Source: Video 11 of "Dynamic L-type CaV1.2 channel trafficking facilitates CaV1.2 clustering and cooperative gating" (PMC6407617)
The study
The authors express fluorescently tagged CaV1.2, an L-type voltage-gated calcium channel, in tsA-201 cells (a human embryonic kidney-derived line) and use live imaging to study where the channel is and how it behaves inside the cell and near the plasma membrane, with and without drugs that depolymerise microtubules or actin.

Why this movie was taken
It is the vehicle-treated (no cytoskeletal drug) example of a TIRF photobleaching experiment. The cell expresses CaV1.2 tagged with tRFP (red) plus the β3 and α2δ subunits. TIRF excites only about the lowest 100 nm of the cell, next to the coverslip. The cell is recorded at low laser power (4%), bleached in that thin layer at full power, then recorded again at 4%. Single panel, with text cards such as "PRE-BLEACH RECORDING" between parts. Methods give 5 Hz imaging, but the frame interval of this file is not certain; the printed clock reads 398.80 s in the last usable frame. Scale bar 10 µm. Room temperature.

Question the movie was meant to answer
What does the CaV1.2-RFP signal near the membrane look like and do before the bleach, and what, if anything, changes after it, where and how soon?

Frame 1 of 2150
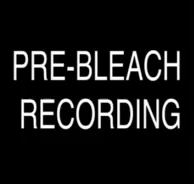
The system is a tsA-201 cell building an L-type calcium channel it would not normally make in quantity. CaV1.2, the pore-forming subunit, carries tRFP. It is synthesised into the endoplasmic reticulum, where, from other work, the cytosolic β3 subunit binds its I-II linker and favours export and stability, while α2δ, anchored on the lumenal (later extracellular) side, promotes surface expression. Channels then generally travel through the Golgi and in vesicles, often along microtubules, before passing the cortical actin and fusing with the plasma membrane; endocytosis removes them again.

TIRF lights only the lowest 100 nm or so, so tRFP there could report channels in the basal membrane, docked or passing vesicles, or ER pressed close to the membrane; brightness alone cannot separate these. Bleaching that layer darkens the tagged channels in it without removing them, so any returning signal must come mainly from unbleached channels, arriving from deeper in the cell or sideways through membrane or ER. Its pattern and speed should help tell these routes apart. With no cytoskeletal drug, microtubules and actin should be intact.

The opening frame is only the pre-bleach title card, so no cell is visible yet and the channel's resting distribution remains unknown.

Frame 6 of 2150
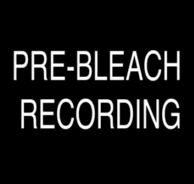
The cell has not yet come into view: the pre-bleach title card is still up, so this interval says nothing about where CaV1.2-tRFP sits or how it moves, and the earlier account stands untested.

What the coming recording should supply is the channel's steady state before bleaching. If tagged channels near the coverslip are mostly held in the basal membrane, or in ER lying against it, the signal should keep a largely fixed pattern from moment to moment. If many ride in vesicles, discrete spots should enter, travel through and leave the thin illuminated layer. That baseline matters because a stable pattern does not by itself mean static molecules: channels could be exchanging continuously while the overall brightness stays level, and only the bleach would expose that turnover.

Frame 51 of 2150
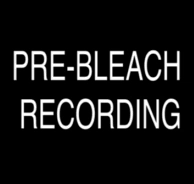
The cell is still hidden behind the pre-bleach title card, so CaV1.2-tRFP has shown neither its resting distribution nor any movement. The unchanged picture is an edited-in card, not evidence of a stable channel population, and it should not be counted as recorded time in the cell.

One point is worth settling before the baseline appears. Even at 4% laser power, repeated TIRF excitation may slowly bleach tRFP in the basal layer, so a gentle, uniform dimming before the bleach would not by itself mean that channels are being endocytosed or are leaving. Real loss of channels would more probably look local, with particular spots or patches fading while their neighbours keep their brightness, although a vesicle moving up out of the thin illuminated layer would look much the same.

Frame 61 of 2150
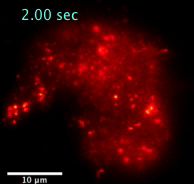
CaV1.2-tRFP near the coverslip forms two populations: a diffuse haze under much of the cell and brighter puncta and clusters, several gathered in the narrow side extension and near the opposite margin. The haze probably combines channels spread through the basal membrane with channels in nearby ER, while the puncta could be membrane clusters or vesicles held close to the membrane. The dark bay between the extension and the main body lacks signal, probably because the membrane there is absent or too far from the glass.

Over about 1.6 s on the clock, most large clusters keep their place and shape, so they are probably tethered, docked or anchored in the membrane. A few small, dim spots in the main body and along its inner edge shift by well under a micrometre, appear or fade, consistent with vesicles moving within or through the layer, though at this brightness noise could account for some. Nothing here shows fusion or endocytosis.

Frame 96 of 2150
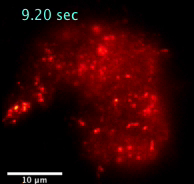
CaV1.2-tRFP is being carried actively beneath the membrane before any bleach. The clearest case is at the far margin, where a bright cluster loosens between 2 and 6 s and one punctum then leaves it, covering about 2.6 µm toward the main body by 9.2 s. That run averages about 0.8 µm/s along one heading and slows at its end; it is too sustained for flicker and probably reflects a vesicle pulled along a microtubule by a motor. In the lower lobe another punctum appears by 6 s and moves about 1 µm away from its neighbours, while an oblique elongated structure turns upright and then stays put. Such rods may be tubular carriers, chains of vesicles or ER segments.

The large upper puncta hardly move, so mobile and tethered pools coexist. The whole footprint, haze included, dims by roughly 8%, fastest at the start and in every region alike. That uniform loss fits slow bleaching or dark-state conversion of tRFP at 4% power better than removal of channels. No fusion is evident.

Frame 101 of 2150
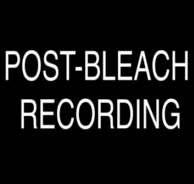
The cell has presumably been bleached between the two recordings, but neither the bleach nor its result is visible: the post-bleach card replaces the cell soon after 9.2 s, so loss of CaV1.2-tRFP signal still has to be confirmed.

The baseline now sharpens what to expect. Carriers moving at about 0.8 µm/s could bring unbleached channels from deeper cytoplasm within seconds, as discrete spots appearing anywhere under the cell. Channels diffusing in the plasma membrane would probably take minutes to spread inward over 10 µm from the unbleached upper surface, refilling the haze from the edges. ER exchange should instead restore a diffuse or network-like signal across the interior. Tethered puncta that stay dark would suggest little exchange. Vesicles within the layer during the bleach would also be dimmed, and any gap before recording resumes could hide the earliest arrivals.

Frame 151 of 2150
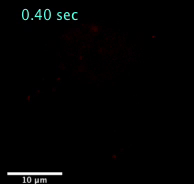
The bleach has switched off most of the tRFP near the coverslip: 0.40 s into the second recording the basal layer is almost black, with about 2% of the earlier signal left under the main body, assuming the display scale is unchanged. The channels themselves are presumably still in place but dark, so this is the low starting point for measuring exchange.

What survives is very faint and uneven. A weak haze remains under the upper cell body, while the rest of the footprint is nearly empty except for a few puncta in the side extension, the lower lobe and near the upper far edge. The haze probably comes from unbleached channels just deeper, perhaps in ER or Golgi, reached by stray or weak evanescent light. The puncta could be incompletely bleached clusters or vesicles that have just dropped into the layer. At about 0.8 µm/s a carrier could cross 100 nm well within 0.4 s, and the gap since bleaching is unknown, so new arrivals cannot be excluded, but recovery is not yet shown.

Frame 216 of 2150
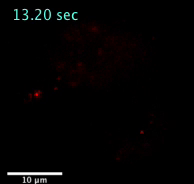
Unbleached CaV1.2-tRFP is returning to the basal layer within seconds, although the layer is still very dim. Under the main body the haze strengthens gradually from about 4 s and widens toward the margins by 13 s, instead of filling inward from the edge. That fits exchange through ER, or supply from deeper cytoplasm, better than lateral diffusion in plasma membrane, though tRFP leaving a reversible dark state could contribute.

Discrete arrivals add to this. In the side extension, a bright cluster appears between 4.4 and 6.8 s beside a punctum that was already visible, then grows until 13.2 s, probably as carriers gather there, as they may have done before the bleach. The lower lobe, reduced to a couple of puncta at first, gains faint haze and several spots along its far margin from about 4 s, so supply reaches distant parts of the cell too. Spots persist without clearly spreading into the membrane, so trafficking is supported but fusion is not shown.

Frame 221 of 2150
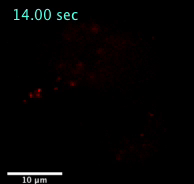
The channel's carriers in the side extension are rearranging within a second, while the rest of the basal layer refills too slowly to show a clear change. The cluster that grew there by 13.2 s had one bright core. By 14.0 s a compact bright punctum lies about 0.8 µm from that core's place, where only dimmer CaV1.2-tRFP remains. Either a vesicle moved off at about 1 µm/s, close to the motor-like speeds before the bleach, or another dropped into the layer as the first dimmed. The neighbouring spot toward the tip also becomes brighter and more compact. This supports a gathering of separate carriers over a single membrane patch.

At the lower margin of the main body, a faint spot brightens without moving, probably by sinking closer to the glass or receiving unbleached channels. In the lower lobe, one punctum dims and shifts about 0.5 µm, near the limit of what this signal can establish. No spot visibly spreads into the membrane, so fusion remains unshown.

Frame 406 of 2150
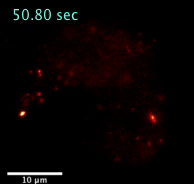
The cell now sends bright, unbleached CaV1.2-tRFP carriers along its far margin, each starting in the lower lobe. At 23.6 s a rod appears there and grows to about 2 µm; it pauses until 26.8 s, then runs about 5.4 µm up the margin toward the main body by 30.8 s, near 1.3 µm/s, and fades. At 40-43 s a soft patch swells in the lobe, and from 44.4 s a much brighter, compact carrier leaves that area, covering about 5.5 µm along the same margin by 50.8 s at roughly 0.9 µm/s. The patch is probably a carrier still above the focal layer before it descends. Such sustained runs fit motors on a shared microtubule route.

In the side extension, an intense punctum appears between 41 and 43 s and slides about 1.7 µm nearer the tip from 45.2 to 50.8 s. Recovery from a dark state cannot explain such arrivals. A punctum between extension and main body holds its place throughout, so tethered and mobile pools still coexist.

Haze under the main body roughly triples, to about 15% of its pre-bleach level, without an advancing edge, favouring supply from within the cell. The bright carriers remain compact, so fusion is not shown.

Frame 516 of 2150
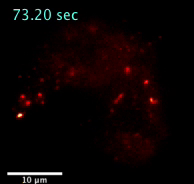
The cell runs its CaV1.2-tRFP carriers both ways along a corridor beneath the far margin. The bright carrier that climbed out of the lower lobe covers another 5 µm toward the main body by 55.6 s, at about 1 µm/s, then fades by 57.2 s without a spreading halo, leaving two dim spots behind on its route. At 64.4 s another carrier starts from the margin, runs about 3 µm toward the main body by 66 s, then turns and comes back about 3 µm, stopping by 69.2 s beside a dim spot and holding to 73.2 s. A reversal this direct suggests opposing motors on one track and a capture site at its end.

In the lower lobe, soft patches brighten at 61-64 s and again at 66-68 s, then fade, probably deeper carriers dipping toward the glass. At the inner edge of the neck a spot at 70 s lengthens into a rod about 2 µm long by 73.2 s, possibly a tubule being drawn out. In the extension, the intense punctum drifts only about 0.6 µm, and two neighbours that brighten by 66 s also hold.

The main-body haze keeps rising, from about 15% to 22% of its pre-bleach level, so diffuse recovery accompanies vesicle traffic. Fusion is not seen.

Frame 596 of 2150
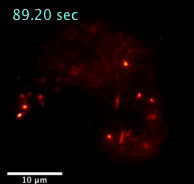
The cell's deliveries now concentrate in the neck and lower lobe, and its tubular carriers appear to exchange vesicles. The rod of CaV1.2-tRFP at the neck's inner edge survives all 16 s, swinging from oblique to upright while barely travelling, perhaps because it is a tubule on a bending microtubule. A punctum stands off its upper end at 75.6-78 s and comes back against it by 79 s. At 82.8 s a bright punctum sits at its lower end, then moves clear by 84.4 s at about 1 µm/s, pauses some 2 µm away and is gone by 88.4 s. This looks like a vesicle separating from the tubule, though one merely passing cannot be excluded.

In the lower lobe, a punctum brightening from 81 s climbs about 4 µm toward the neck by 89.2 s, near 0.5 µm/s, and a second rod joins it from 84 s. Along the far margin, one carrier fades by 78.8 s; another appears at 83.6 s and moves inward at about 0.6 µm/s before stopping. The carrier docked earlier holds, and the extension's puncta stay clustered.

Main-body haze is steady, but haze under the lobe nearly doubles, to about a quarter of its pre-bleach level. Fusion with the membrane is still not evident.

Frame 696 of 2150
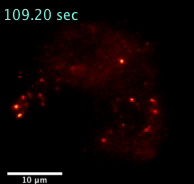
The cell is moving CaV1.2-tRFP carriers in a stop-and-go fashion, with some held in place while others pass. Along the far margin one punctum stays put for all 20 s. A dim patch below it sharpens and climbs about 1.3 µm by 90.8 s, brightening as it goes, and settles beside it; this looks like a carrier nearing the glass as it docks. Just inward, a bright carrier pauses, then creeps about 1.5 µm at roughly 0.2-0.3 µm/s after about 100 s. In the extension, a punctum moves about 1.4 µm outward by 98.8 s and stops. These pauses probably reflect tethering, perhaps to cortical actin, between microtubule runs.

The neck rod fades gradually in place, so it probably lifts from the glass or bleaches; abrupt emptying into the membrane is unlikely. The lower-lobe rod turns by 95.6 s and is gone by 98.8 s. Another rod condenses at the lobe's far side by 105.2 s and dashes about 4 µm toward the neck by 107.6 s, near 1.7 µm/s, stopping where a dimmer spot already sat. That is among the fastest runs so far. The haze shows no clear rise, and fusion remains unshown.

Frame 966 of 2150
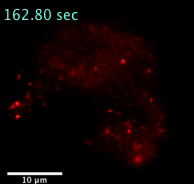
The cell has shifted its CaV1.2-tRFP traffic into the lower lobe, while tethered carriers elsewhere stay put and dim. Over about 54 s, one punctum under the main body barely moves and the extension keeps its outer cluster. Of three far-margin carriers, one leaves by about 115 s, one creeps some 2 µm inward by 117 s, and one holds throughout, fading to about half, probably by photobleaching.

In the lobe, spots multiply from about 121 s, with rods about 2 µm long at several places, including a thin oblique one near the margin at 154 s. The brightest punctum arrives near 144 s and then stays within about 1 µm to 162.8 s. Between about 155 and 160 s a thin line some 3 µm long runs through it and then disappears, as if a tubule were drawn from, or slid past, a held endosome.

At the lobe's tip a soft round patch appears at 141-144 s, brightens again from 147 to 153 s, vanishes, and returns from 161 s. Such coming and going fits deeper carriers dipping toward the glass better than channels released into membrane, which should not gather again. Haze under the lobe strengthens to about 27% of its pre-bleach level.

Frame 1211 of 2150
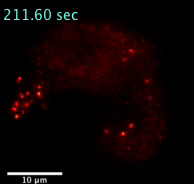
The cell's bright CaV1.2-tRFP carriers now collect in the side extension, while the lower lobe goes from many spots to a few held ones. The extension kept three bright puncta until about 180 s. Then others brightened inward of them, mostly after 195.6 s, giving about ten discrete puncta by 211.6 s. Their staggered appearance favours delivery and capture of separate vesicles, although a slight settling of the extension toward the glass could add brightness.

In the lobe, the soft patch near the tip is bright to about 173 s, spreads into haze by 179.6 s, then another patch forms at 181-184 s, shifts to the tip and condenses into a compact punctum by 188 s. A patch that sharpens like this is probably a carrier descending to the glass, not channels dispersing in membrane. The punctum moves about 2 µm by 192 s and pauses to 198.0 s; by 198.8 s it has gone, and an equally bright one sits about 3.5 µm inward. One vesicle would need about 4 µm/s, so two may be involved. The newcomer drifts inward at about 0.6 µm/s and stops among the held puncta. Two lobe puncta and one under the main body persist for most of the interval, so tethering sites may be reused.

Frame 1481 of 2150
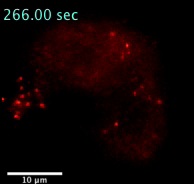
The cell keeps its CaV1.2-tRFP carriers gathered in the side extension, but this gathering is a turnover of vesicles at favoured sites. The brightest punctum, at the extension's inner end, holds its brightness to about 242 s, then fades over roughly 4 s with no halo, while a dimmer spot shows about 1 µm away. A gradual loss fits lifting off the glass or being drawn away better than a sudden release into the membrane. The uppermost site empties by about 230 s and refills gradually from about 241 s, while a punctum moves out beyond the others by 230 s and then stays, probably tethered. Such independent changes argue against the whole extension simply settling toward the glass.

In the lower lobe, three puncta become a row of four along the inner edge by 230 s. Two of them close to within about 1 µm near 235 s and part again, one then fading, an apparent brief contact. Two hold to 266 s, one dimming. Four spots are strung across the neck by 266 s, consistent with renewed traffic along that corridor.

Main-body haze creeps up to about a third of its pre-bleach level while the lobe's declines, so most visible change still comes from vesicles.

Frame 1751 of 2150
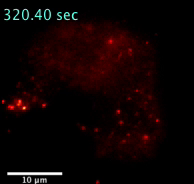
The side extension is drawing its CaV1.2-tRFP carriers into a tight group. One punctum there brightens sharply by 283.6 s, an elongated neighbour joins it by 293.2 s, and both hold to 320.4 s, consistent with capture or merging of carriers. Between 302 and 320.4 s the lower puncta creep about 1.5 µm toward this core, while the upper ones fade or shift inward. At about 0.1 µm/s, this is slower than the earlier motor-like runs, so the extension's cortex may be contracting, though outer and inner puncta that stay put argue against whole-cell drift. The glow around the core could be channels in membrane or out-of-focus vesicles.

The lower lobe gains many small spots after 293.2 s, ending with more than ten, so supply continues five minutes after bleaching. Two puncta lie near or beyond its inner edge at 320.4 s, perhaps in a thin process. A main-body punctum drifts about 1 µm, then holds from 293.2 s. The main-body haze shows no clear rise, and fusion remains unshown.

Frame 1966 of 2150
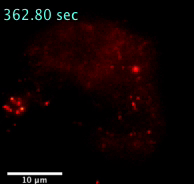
The cell keeps its CaV1.2-tRFP carriers circulating six minutes after the bleach, while the side extension rearranges its captured ones. Its tight core loosens from about 345 s into more, smaller puncta and an open ring about 4 µm across by 362.8 s, which counts against my suggestion of a contracting cortex. One bright member holds, so vesicles are probably redistributing around tethering sites.

In the lower lobe, a bright carrier appears at the far margin within a second at 330 s, holds about 7 s and fades by 339.6 s without a halo: a visit, with no sign of delivery into the membrane. At the inner edge, two puncta about 4 µm apart at 329 s close steadily and meet by 343 s. They become a rod about 1.5 µm long, and by 353 s a bright part leaves while a dim spot stays, as if carriers had joined and divided. The bright part moves about 3 µm outward by 356.4 s, then 3 µm toward the neck by 362.8 s, at roughly 0.5 µm/s, turning along its path as expected of a tubule on microtubules.

The main body's long-held punctum fades near 338-341 s without a visible halo. A broad one near the far margin appears by 354.8 s and brightens strongly, perhaps an endosome nearing the glass. Main-body haze barely changes, lobe haze falls, and fusion with the plasma membrane remains unshown.

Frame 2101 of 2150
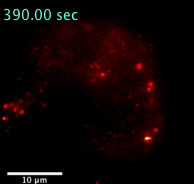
The cell is moving CaV1.2-tRFP carriers both ways along the neck, strengthening the case for microtubule tracks. The rod now reverses toward the lower lobe, covering about 4 µm from 365.2 to 370 s at about 0.9 µm/s, stalls to about 382 s, then disappears by 386 s. Meanwhile an inner-edge punctum climbs toward the main body in unequal steps, pausing and brightening at 374-377 s before a run that peaks near 1.3 µm/s around 380-382 s; after some 9 µm in all it stops by 386.8 s. Opposing motors or differently oriented microtubules could explain this.

At the far margin, a broad, dim patch appears by 371.6 s, sharpens, then resolves into two puncta about 0.9 µm apart, probably a vesicle cluster settling onto the glass and loosening. A very bright carrier enters the lobe's margin by 374 s, slides about 2 µm along it, then moves about 2.7 µm inward by 390 s, still compact, so its channels have not visibly spread into the membrane.

The extension's ring collapses into an oblique string, while the main body's broad punctum stays within about 1 µm. Haze shows no clear rise: delivery near the membrane is well supported, fusion is not.

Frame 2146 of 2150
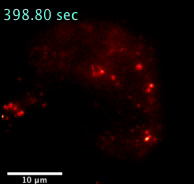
The cell's CaV1.2-tRFP supply is still running at the end of the recording. The carrier that climbed the neck's inner edge now stays within about 0.6 µm, and a second follows it: a dim punctum appears by 393.2 s, brightens, and covers about 4 µm toward it in uneven steps, averaging 0.7 µm/s. This fits a shared microtubule route into a capture site; the brightening suggests descent toward the glass.

In the lower lobe, the brightest carrier stops travelling but turns from lengthwise to oblique, as though tethered yet free to pivot. A spot at the margin becomes two, then a short rod that slides down beside it by 394 s and fades, with no halo. The far-margin pair and main-body punctum hold, while the extension's puncta draw together.

Overall, unbleached channels return within seconds, as mobile and held carriers across the cell. The main-body haze returns more slowly, reaching half its plateau near 50 s and levelling at about a third of its pre-bleach brightness after some four minutes; the lobe ends near 15%. Fusion with the plasma membrane is never shown, and microtubule dependence remains an inference without the drug-treated cells.

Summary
The tsA-201 cell keeps a circulating pool of CaV1.2-tRFP near its basal membrane, made of diffuse haze, held puncta and moving carriers. Before the bleach (to 9.2 s), large clusters mostly stayed put while one punctum ran about 2.6 µm at roughly 0.8 µm/s, a motor-like speed; the whole signal dimmed about 8%, probably through bleaching.

The bleach left the layer almost black at 0.4 s on the restarted clock. Puncta appeared in the extension by 6.8 s. Haze under the main body rose from the first seconds without filling in from the edge, reached about 15% of its earlier level at 50 s and levelled near a third after about four minutes; haze under the lobe peaked near 25-27% at 90-165 s and then fell. Bright carriers left the lower lobe from 24 and 44 s and ran along the far margin at 0.9-1.3 µm/s. Later ones moved at about 0.2-1.7 µm/s, paused and sometimes reversed, while one docked at the far margin by 69 s was still there at about 206 s. Rods about 2 µm long, probably tubular carriers, recurred, and some appeared to join or shed puncta. Traffic continued to 398.8 s. Channels probably come from deeper stores along microtubules, with tethering near the membrane; in cardiac-type HL-1 cells a CaV1.2 pool lies along microtubules and recycles to the surface [PMC6135870].

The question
The movie answers this partly. Before the bleach (frames 61-96), CaV1.2-RFP forms haze plus puncta, some held and some moving. After near-complete loss (frame 151), faint haze and puncta return within about 4-13 s (frame 216), bright carriers arrive from 24 s (before frame 406), and arrivals continue throughout the footprint to frame 2146. Discrete moving spots clearly show delivery into the layer near the membrane. Haze recovers to about a third under the main body, with slow bleaching by the recording itself working against it; its source (ER, membrane, deeper light or dark-state recovery) is unresolved. Carriers that vanished left no spreading halo, so fusion with the plasma membrane is never shown. The gap after bleaching is unknown, and cytoskeletal dependence needs the drug-treated cells.

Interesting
First, rods may be places where carriers join and divide. A punctum left the lower end of the neck rod at 82.8-84.4 s; two lobe puncta met by 343 s, became a rod, and a bright part left by 353 s. The contacts and separations are clear, true membrane fusion or fission is not; vesicles passing closely would look similar. Co-imaging microtubules with Rab8 or Rab11, at higher resolution, would test this.

Second, soft patches in the lower lobe repeatedly precede compact carriers (40-44 s, 181-188 s) or come and go (61-68, 141-153 s). They are probably carriers or endosomes sinking toward the glass. I am moderately sure; dual-depth TIRF would show it. The side extension also gathers carriers: about ten puncta at 211.6 s, a tight core near 320 s, an open ring at 362.8 s. Actin, ELKS or LL5β imaging, plus a pH-sensitive extracellular tag on α2δ or CaV1.2, could separate capture from fusion.

Third, carriers travel both ways on the same routes: along the far margin (a reversal at 64-69 s) and the neck (365-399 s). Shared tracks of mixed polarity or opposing motors could explain this. The reversals are well supported when followed every 0.8 s, their cause is not. EB3 comets and kinesin or dynein inhibition would help.

